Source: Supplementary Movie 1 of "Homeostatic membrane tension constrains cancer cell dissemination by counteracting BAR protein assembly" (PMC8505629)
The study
The authors use optical tweezers to pull thin membrane tethers from single cultured cells. The force on a tether is used to estimate plasma membrane tension, which they compare between epithelial cells and cancer cells and relate to cell movement.

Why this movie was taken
It shows metastatic human breast cancer cells during tether measurements. Cells are on glass-bottom dishes at 37 °C, in transmitted light with no fluorescent marker and no drug or gene treatment mentioned. Small round objects outside the cells include 1.5 µm silica beads coated with concanavalin A; a trapped bead is touched to the side of a cell and pulled away. Black arrows mark the membrane tether. Two panels side by side, labelled "with ruffling" (left) and "with blebbing" (right). The first frame shows MDA-MB-231 cells and the last shows Hs578T cells, so the two lines appear to be shown one after the other. One frame per 2 s; a printed clock reads 00:00 in the first frame and 01:00 in the last (apparently min:s, probably restarting for the second line). Scale bar 10 µm.

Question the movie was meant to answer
What do the cell surface and its protrusions look like, and how do they behave over time, in each labelled cell while a tether is held?

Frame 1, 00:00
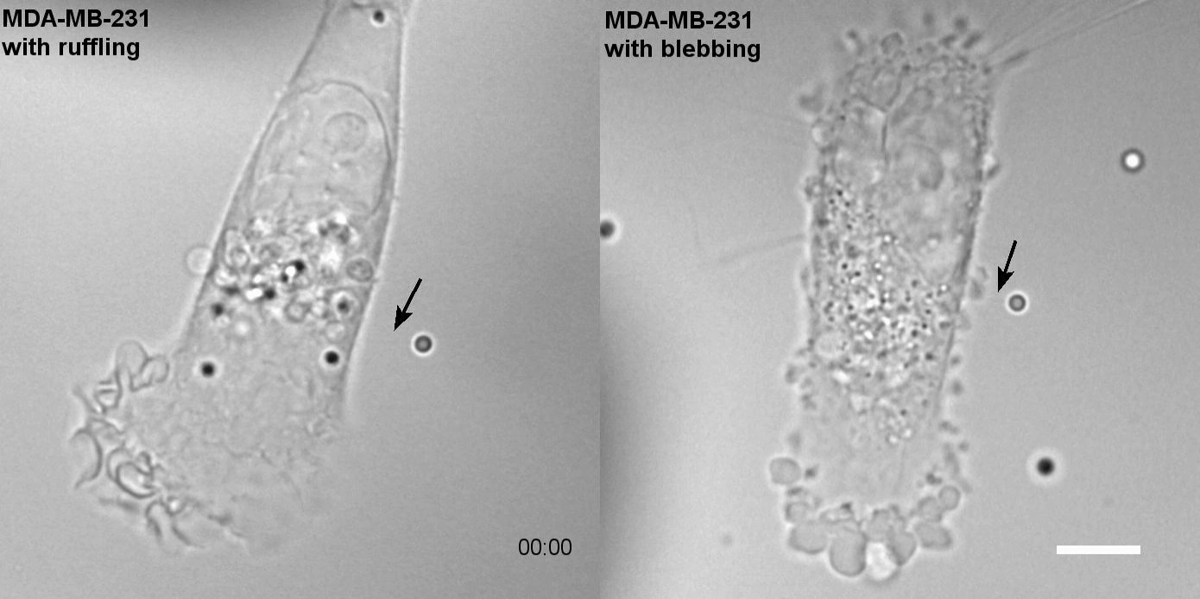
These are two MDA-MB-231 cells, a metastatic breast cancer line, each with its plasma membrane pinned to a thin actomyosin cortex by linkers such as ERM proteins. Where actin polymerises against the membrane, it pushes out sheets that can lift and fold back as ruffles. Where membrane detaches from the cortex or the cortex breaks, cytoplasmic pressure inflates a bleb, which in other cells is retracted once a new cortex assembles inside it. The bead draws out a membrane tube, and the force holding it reflects in-plane tension plus membrane-to-cortex attachment.

Both cells are elongated and polarised. In the ruffling cell, a largely smooth-sided body holds the nucleus with its nucleolus and a vesicle-rich region, and opens into a broad, thin end, probably the leading edge, where curved folds crowd one margin. One pale, round outline about 3 µm across sits on its flank opposite the tether and could be a lone bleb or a vesicle above the focal plane. The blebbing cell bears small protrusions along its flanks and rounded blebs up to about 4 µm wide clustered at one end, while thin fibres at the opposite end, probably retraction fibres, suggest that end is the rear. Each bead sits roughly 6–7 µm from the cell's flank, away from the largest protrusions; the tether itself is barely resolved. One frame cannot show whether any protrusion is growing or retracting.

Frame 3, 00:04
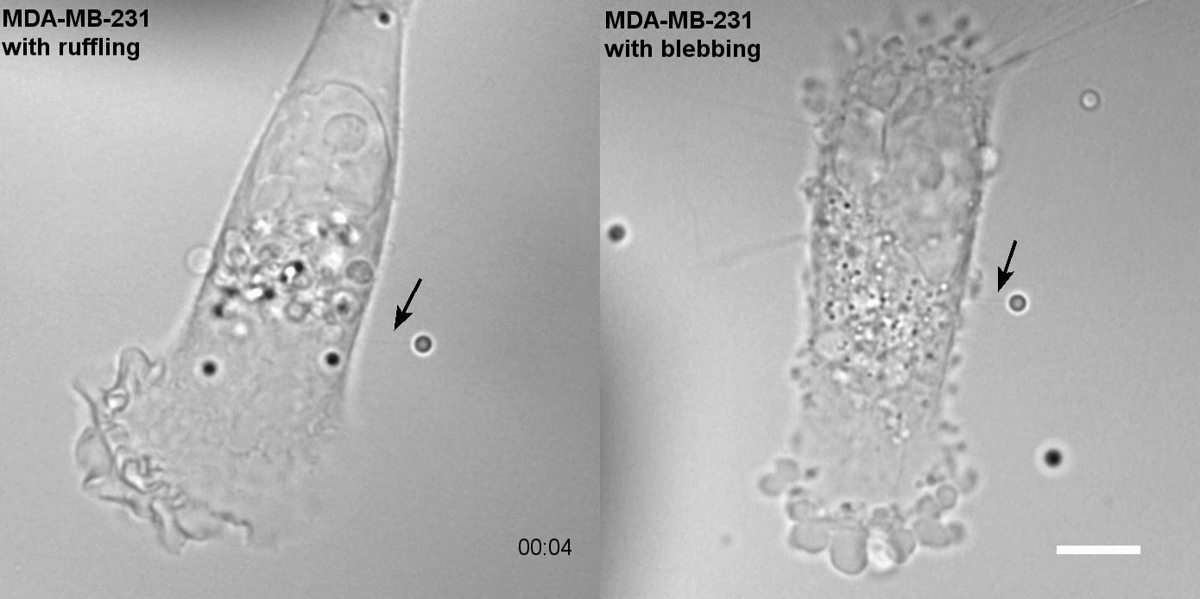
The blebbing cell is inflating new membrane within seconds. At one corner of its bleb-rich end, a second lobe appears beside a bleb by 2 s and reaches nearly 3 µm across by 4 s, while the older bleb looks slightly smaller. Smaller lobes swell at the opposite corner, and a bleb rounds out on the flank near the nucleus. This speed and the smooth, round shape fit cytoplasm being pushed under pressure into membrane freed from its cortex. The new lobe may have opened from the older bleb's own weak spot, but a neighbouring origin is equally possible. Most of the large terminal blebs persist, so a full inflation-retraction cycle has not been seen.

In the ruffling cell, the separate curved folds rearrange into longer wavy sheets along the same margin, probably through actin-driven lifting and folding. The pale round outline on its flank does not change, and no new bleb forms there. Both trapped beads stay put as loose beads drift, showing the traps hold but not how the tether force changes.

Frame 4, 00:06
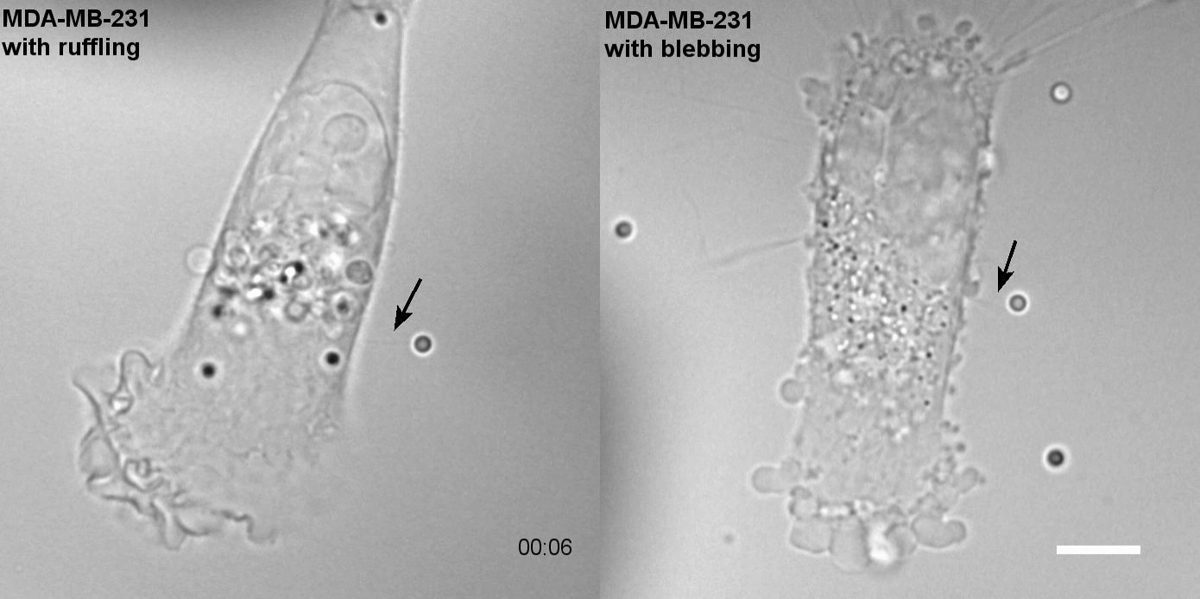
The blebbing cell has opened a new weak point along its side as well as its end. On the flank opposite the tether, a round bleb nearly 3 µm across stands where only a small bump was visible in the previous frame. Its smooth, round outline fits membrane freed from its cortex and filled by pressure. Its growth cannot be timed, however: the granules and focus of the whole cell change abruptly at this one step, so the cell was probably refocused and some time may be missing.

At the bleb-rich end, the outer lobe of the corner pair lengthens while its neighbour becomes smaller and fainter. Cytoplasm may have passed from one to the other, or the neighbour may be retracting on its own as it rebuilds a cortex. At the opposite corner, several separate round blebs become less distinct, which could be early retraction or only the new focus. The broad terminal blebs persist, which argues against a long gap.

The ruffling cell, whose sequence runs on unbroken, changes little: its folded sheets shift slightly along the same margin and its flanks gain no blebs. Both trapped beads hold position, so protrusion turnover continues without visibly displacing them.

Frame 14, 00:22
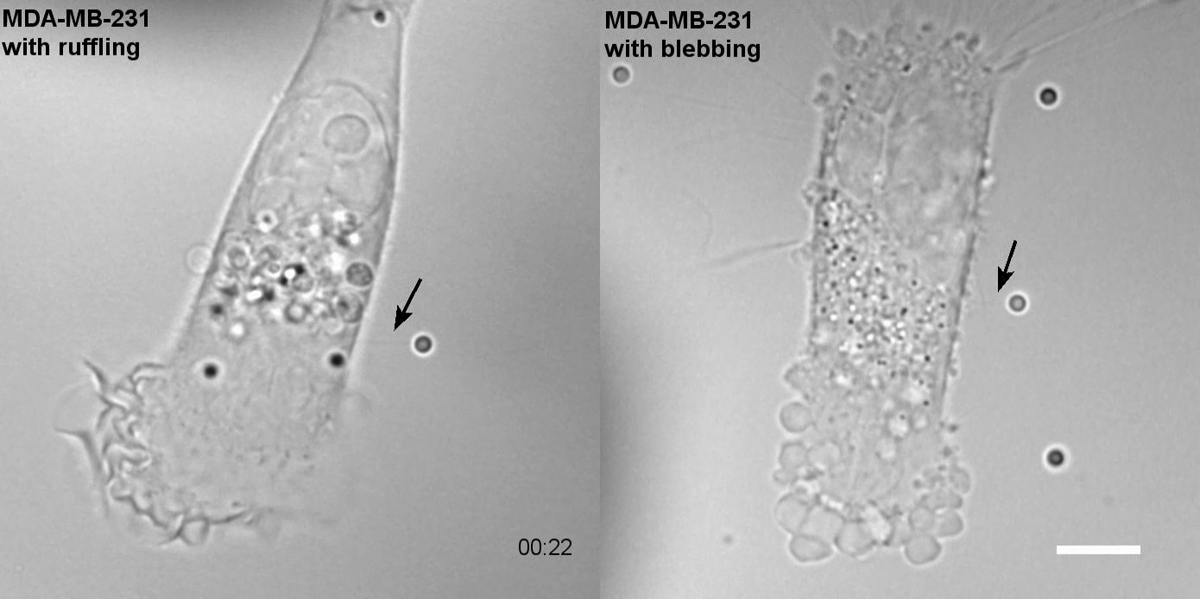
The blebbing cell has now run a full bleb cycle, which earlier frames lacked. On the flank opposite the tether, beside the vesicle-rich region, a bleb swells from a bump to about 3 µm between 00:06 and 00:10, then shrinks over about 12 s to a small bump by 00:22. Fast rise and slower fall fit pressure-driven inflation followed by actomyosin rebuilding under the bare membrane and pulling it back. A bleb near the tether base has also vanished by 00:14, and the larger flank bleb turns wrinkled, as expected if a new cortex is contracting inside it.

At the bleb-rich end, the broad central bleb has given way to smaller lobes, while round blebs now line both corners and the adjoining flank. The tip of this end lies about 1 µm farther back, so this turnover yields no forward movement here.

The ruffling cell remodels its margin: looped folds open into sharper, crumpled ridges that drift inward at roughly 0.15–0.2 µm per second, probably with retrograde actin flow. One thin sheet nevertheless reaches about 2 µm farther out, probably by actin polymerisation. Both trapped beads remain in place.

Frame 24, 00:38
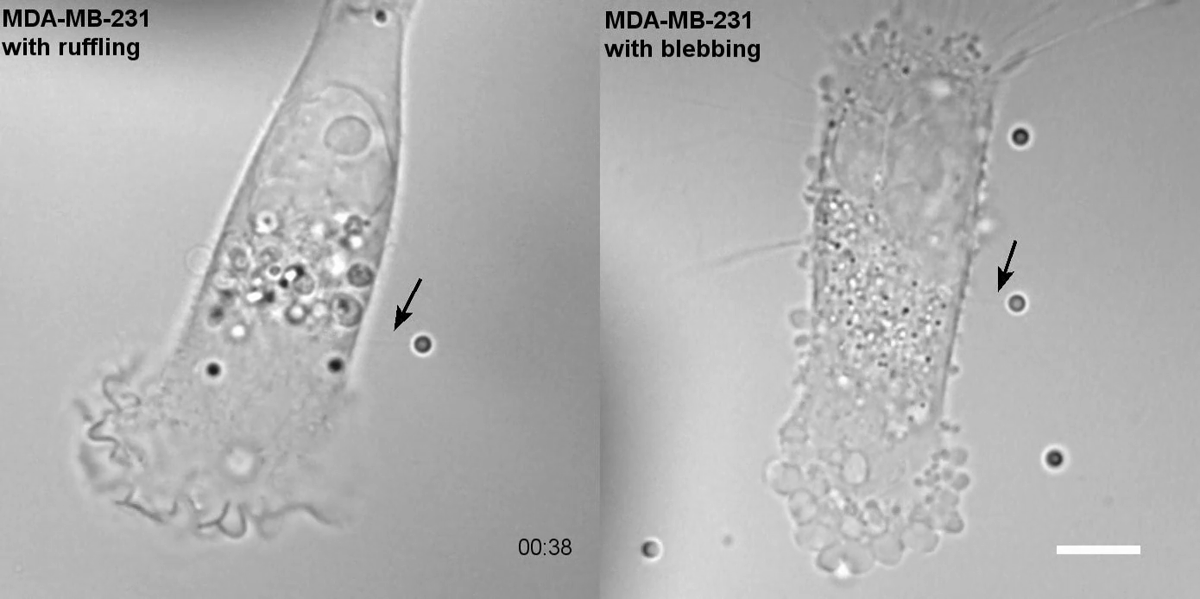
The blebbing cell reshapes its bleb-rich end by retracting some blebs while inflating others. A flank bleb near this end swells to roughly 4–5 µm by 00:28, then narrows from 00:34 and becomes small and angular by 00:38, as expected if a rebuilt cortex is contracting beneath its membrane. The corner blebs draw in while those at the centre persist or enlarge, turning a square end into a rounded one whose tip reaches only about 1–2 µm farther. This could be a slight advance or just shifting bleb positions. Two new blebs beside the vesicle-rich region show that the flank's cortex is still letting go locally. A round outline about 3 µm across also appears within the thin region by 00:36, either a bleb on the upper surface or a vacuole.

The ruffling cell carries its old ridges inward while already pushing out new membrane. The sharp outermost ridge moves back by about 3 µm and the continuous ridges break into separate folds, probably because poorly adhered sheets ride retrograde actin flow. Meanwhile a faint, thin sheet extends about 3 µm beyond that ridge from about 00:28, and a new fold rises within it by 00:36. A bright spot that appears behind this margin only at 00:38 could be a macropinosome or an out-of-focus bead. Both trapped beads hold position.

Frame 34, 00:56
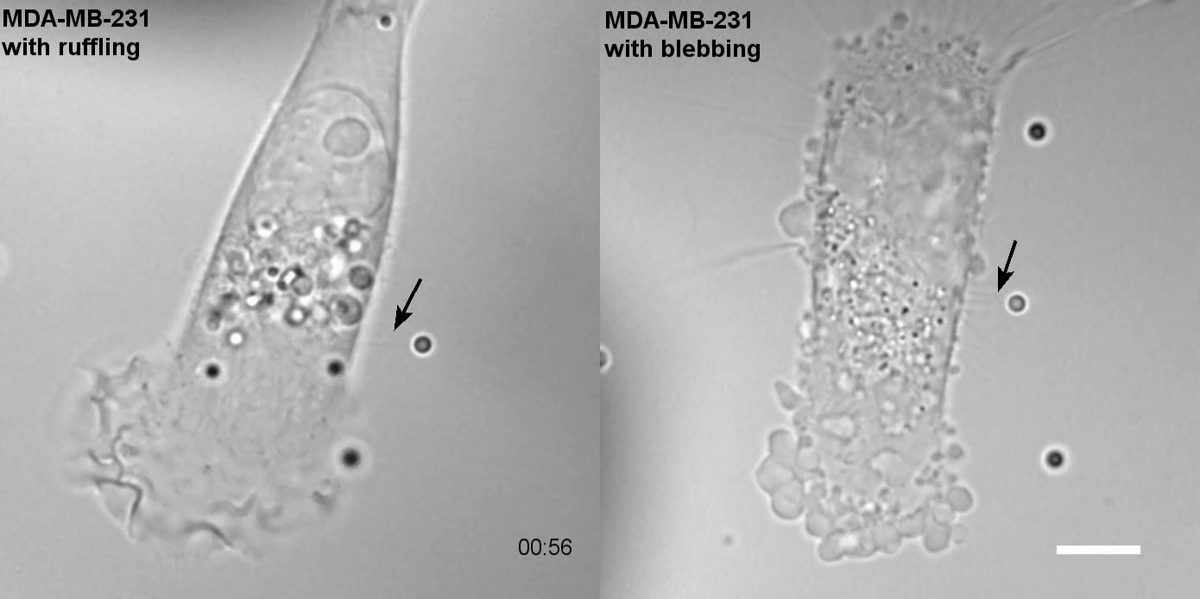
The ruffling cell pushes a thin sheet out in front of its older ruffles, then lifts that sheet into a new ridge. A faint edge already lies beyond the terminal folds at 00:40 and reaches 2–3 µm past them by about 00:46. From 00:50 an arched ridge sharpens within this sheet as its front draws back by 1–2 µm. The older folds move inward at roughly 0.15–0.2 µm per second and fade, as expected if actin polymerises at the new edge while retrograde flow carries ruffles back to flatten into the surface. Sharp ridges also form at one corner. The bright spot noted at 00:38 is a loose bead passing through focus, not a macropinosome.

The blebbing cell shifts its activity back to the corners. One corner inflates a cluster of blebs up to about 4 µm wide, while the centre draws in by about 2 µm and the end flattens again, so the earlier gain was mostly bleb turnover. Beside the nucleus, a bleb swells to nearly 4 µm by 00:42, turns square-sided by 00:46 and has collapsed to bumps by 00:56, another full cycle. A second flank bleb swells to about 4 µm between 00:50 and 00:56. A smaller one appears near the tether base by 00:48, yet both trapped beads hold.

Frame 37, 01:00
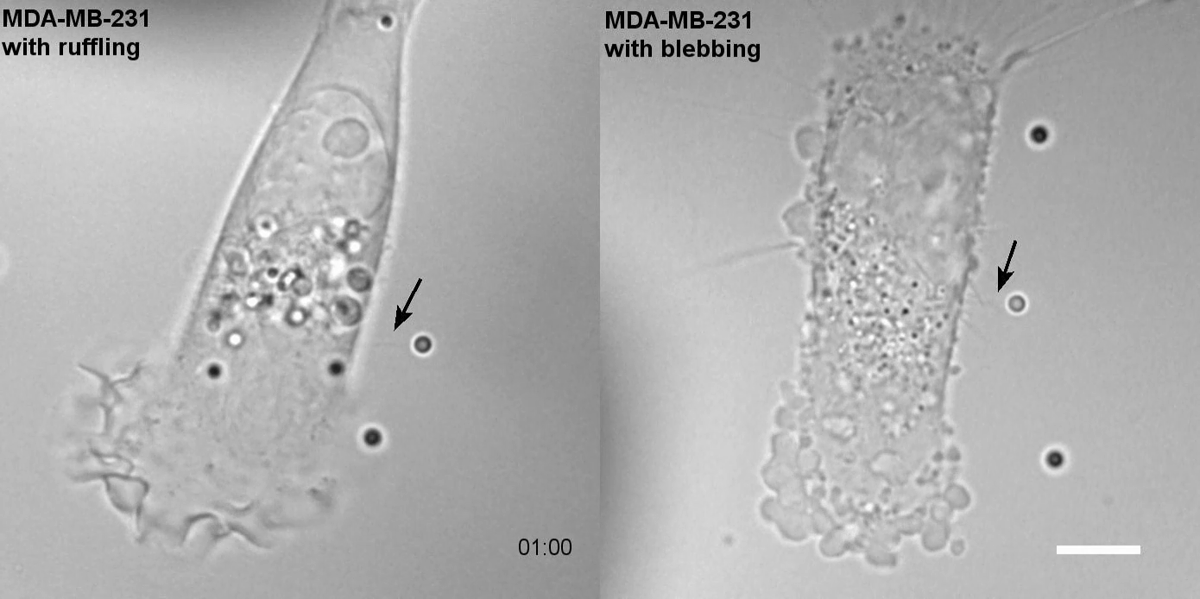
The blebbing cell inflates again beside its nucleus, on the flank opposite the tether, within about 3 µm of where a bleb has just collapsed. A round bleb about 3 µm across stands by 00:58 where only small bumps were visible at 00:56, then changes little by 01:00. A neighbouring bleb, swollen at 00:56, becomes smaller and more angular, probably as new cortex contracts beneath it. Inflation and retraction a few micrometres apart suggest that bleb timing is set locally, by cortex and attachment or by pressure that evens out slowly; in blebbing melanoma cells, stopping blebs in one region leaves others unaffected (PMC3989058). At the bleb-rich end, the corner cluster splits into more lobes and spreads up the flank, while the end gains little ground.

The ruffling cell raises its folds again: an arched ridge along the terminal margin lengthens into a double fold, and a branched ridge at one corner closes into a small loop. Actin is probably lifting membrane here, although slightly better focus may exaggerate the sharpening. No bleb inflates on its flanks, and both trapped beads hold, so each cell has kept its protrusion type throughout the minute.

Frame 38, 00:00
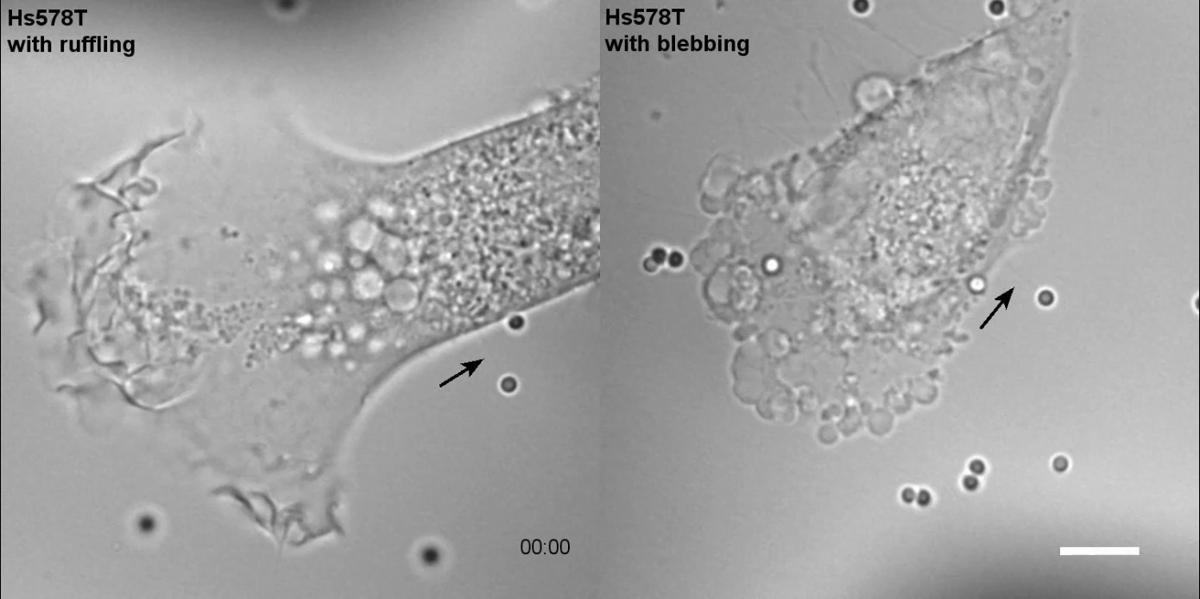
The movie now cuts to two Hs578T cells, a second breast cancer line, so differences from the last frame are differences between cells, not a response over time. The same two surface programs are present. The ruffling cell fans from a granule-packed body into a broad, thin lamella, where folded sheets crowd the far margin and one corner, as expected where actin lifts poorly attached membrane. Its smooth, inward-curved flanks suggest contractile actin bundles strung between adhesions. Pale round vacuoles up to about 4 µm wide sit behind the lamella; they could be macropinosomes, but their origin is not visible.

The blebbing cell is wedge-shaped, with blebs lining its broad end and some on both flanks, including one about 5 µm across. One large terminal bleb about 7 µm wide contains or overlies granular material, perhaps cytoplasm that has entered it. Beads lie several micrometres from each cell's flank by the arrows, but the tethers are barely resolved. Growth and retraction cannot yet be judged.

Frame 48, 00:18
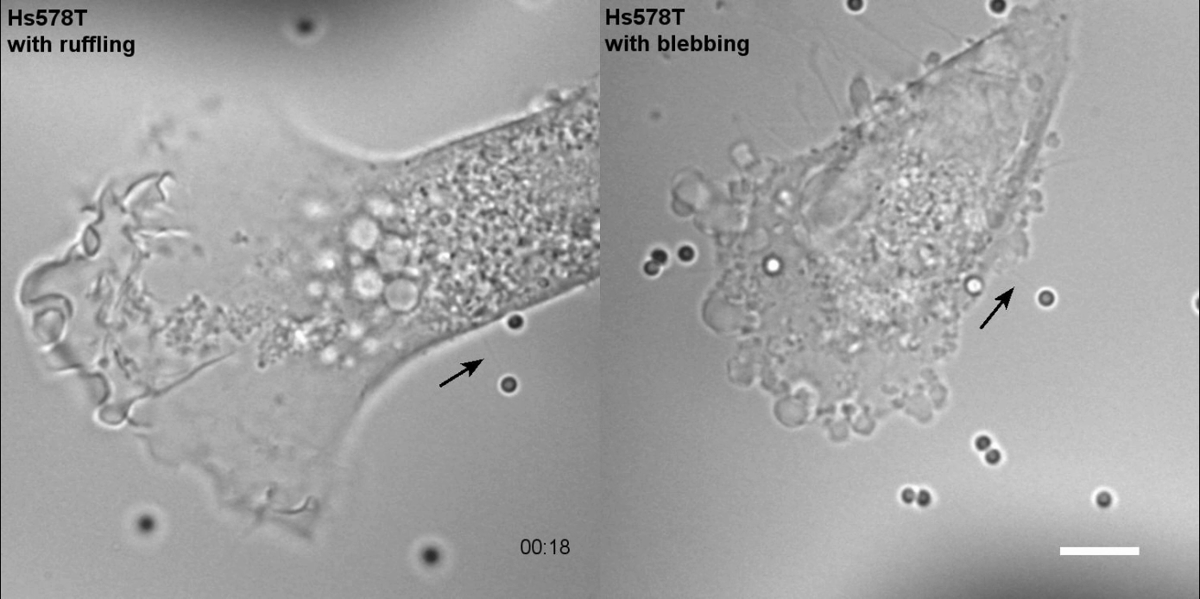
The ruffling cell pushes a thin sheet out beyond its older folds by 00:12, then curls it back. By 00:18 its wavy rim has withdrawn about 2 µm and closes into loops, the larger about 4 µm across. Actin probably drives the sheet out and folds it where adhesion is weak. Such loops could be macropinocytic cups, but none is seen sealing, and the vacuoles behind stay much the same. Ruffles at the side corner shrink and fade, partly through softer focus, so for now protrusion is strongest at the far margin.

The blebbing cell inflates a corner bleb to roughly 4–5 µm within the first 4 s, then replaces most of its blebs, including the 5 µm flank bleb and the granular terminal one. Nearly all of this replacement happens between 00:04 and 00:06, as loose beads also jump, so time may be missing and retraction speed cannot be judged. Afterwards, a new bleb balloons from a corner to about 5 µm between 00:10 and 00:14, while one near the tether turns angular and shrinks, consistent with cortex regrowth. Both trapped beads hold.

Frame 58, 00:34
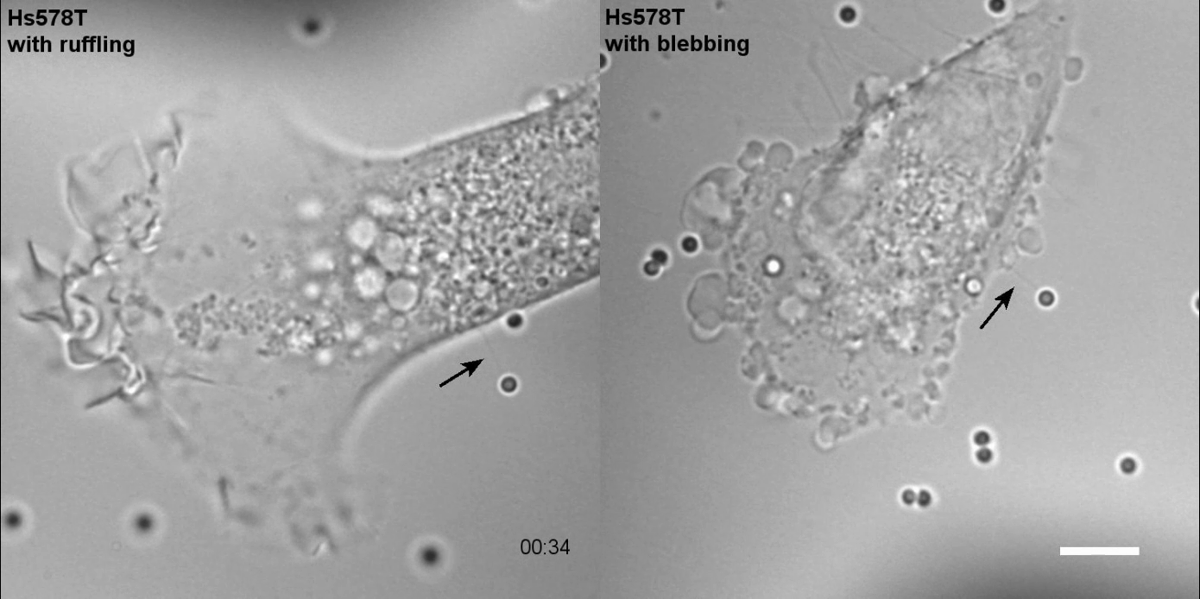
The ruffling cell breaks its looped rim into upright folds while starting a fresh sheet beside it. From 00:22, pointed projections appear at the far margin and lengthen to about 3–5 µm by 00:34; they may be edge-on folds or actin-bundled spikes. The larger loop is carried inward by about 4 µm and tightens to a ring about 3 µm across that keeps its outline. That is how a macropinocytic cup could behave, but ruffles also travel inward, the ring stays joined to the folds, and the vacuoles stay much the same. At the adjoining corner, a thin sheet spreads several micrometres beyond the ridges after 00:26, probably by new actin polymerisation. The side corner also becomes active again.

The blebbing cell inflates two blebs at one corner, to roughly 8 and 5–6 µm, while several terminal blebs shrink. The large ones persist at 00:34, and curved contours inside could be new cortex or overlapping blebs. Another bleb, about 3 µm across, swells near the tether by 00:30, yet both trapped beads hold.

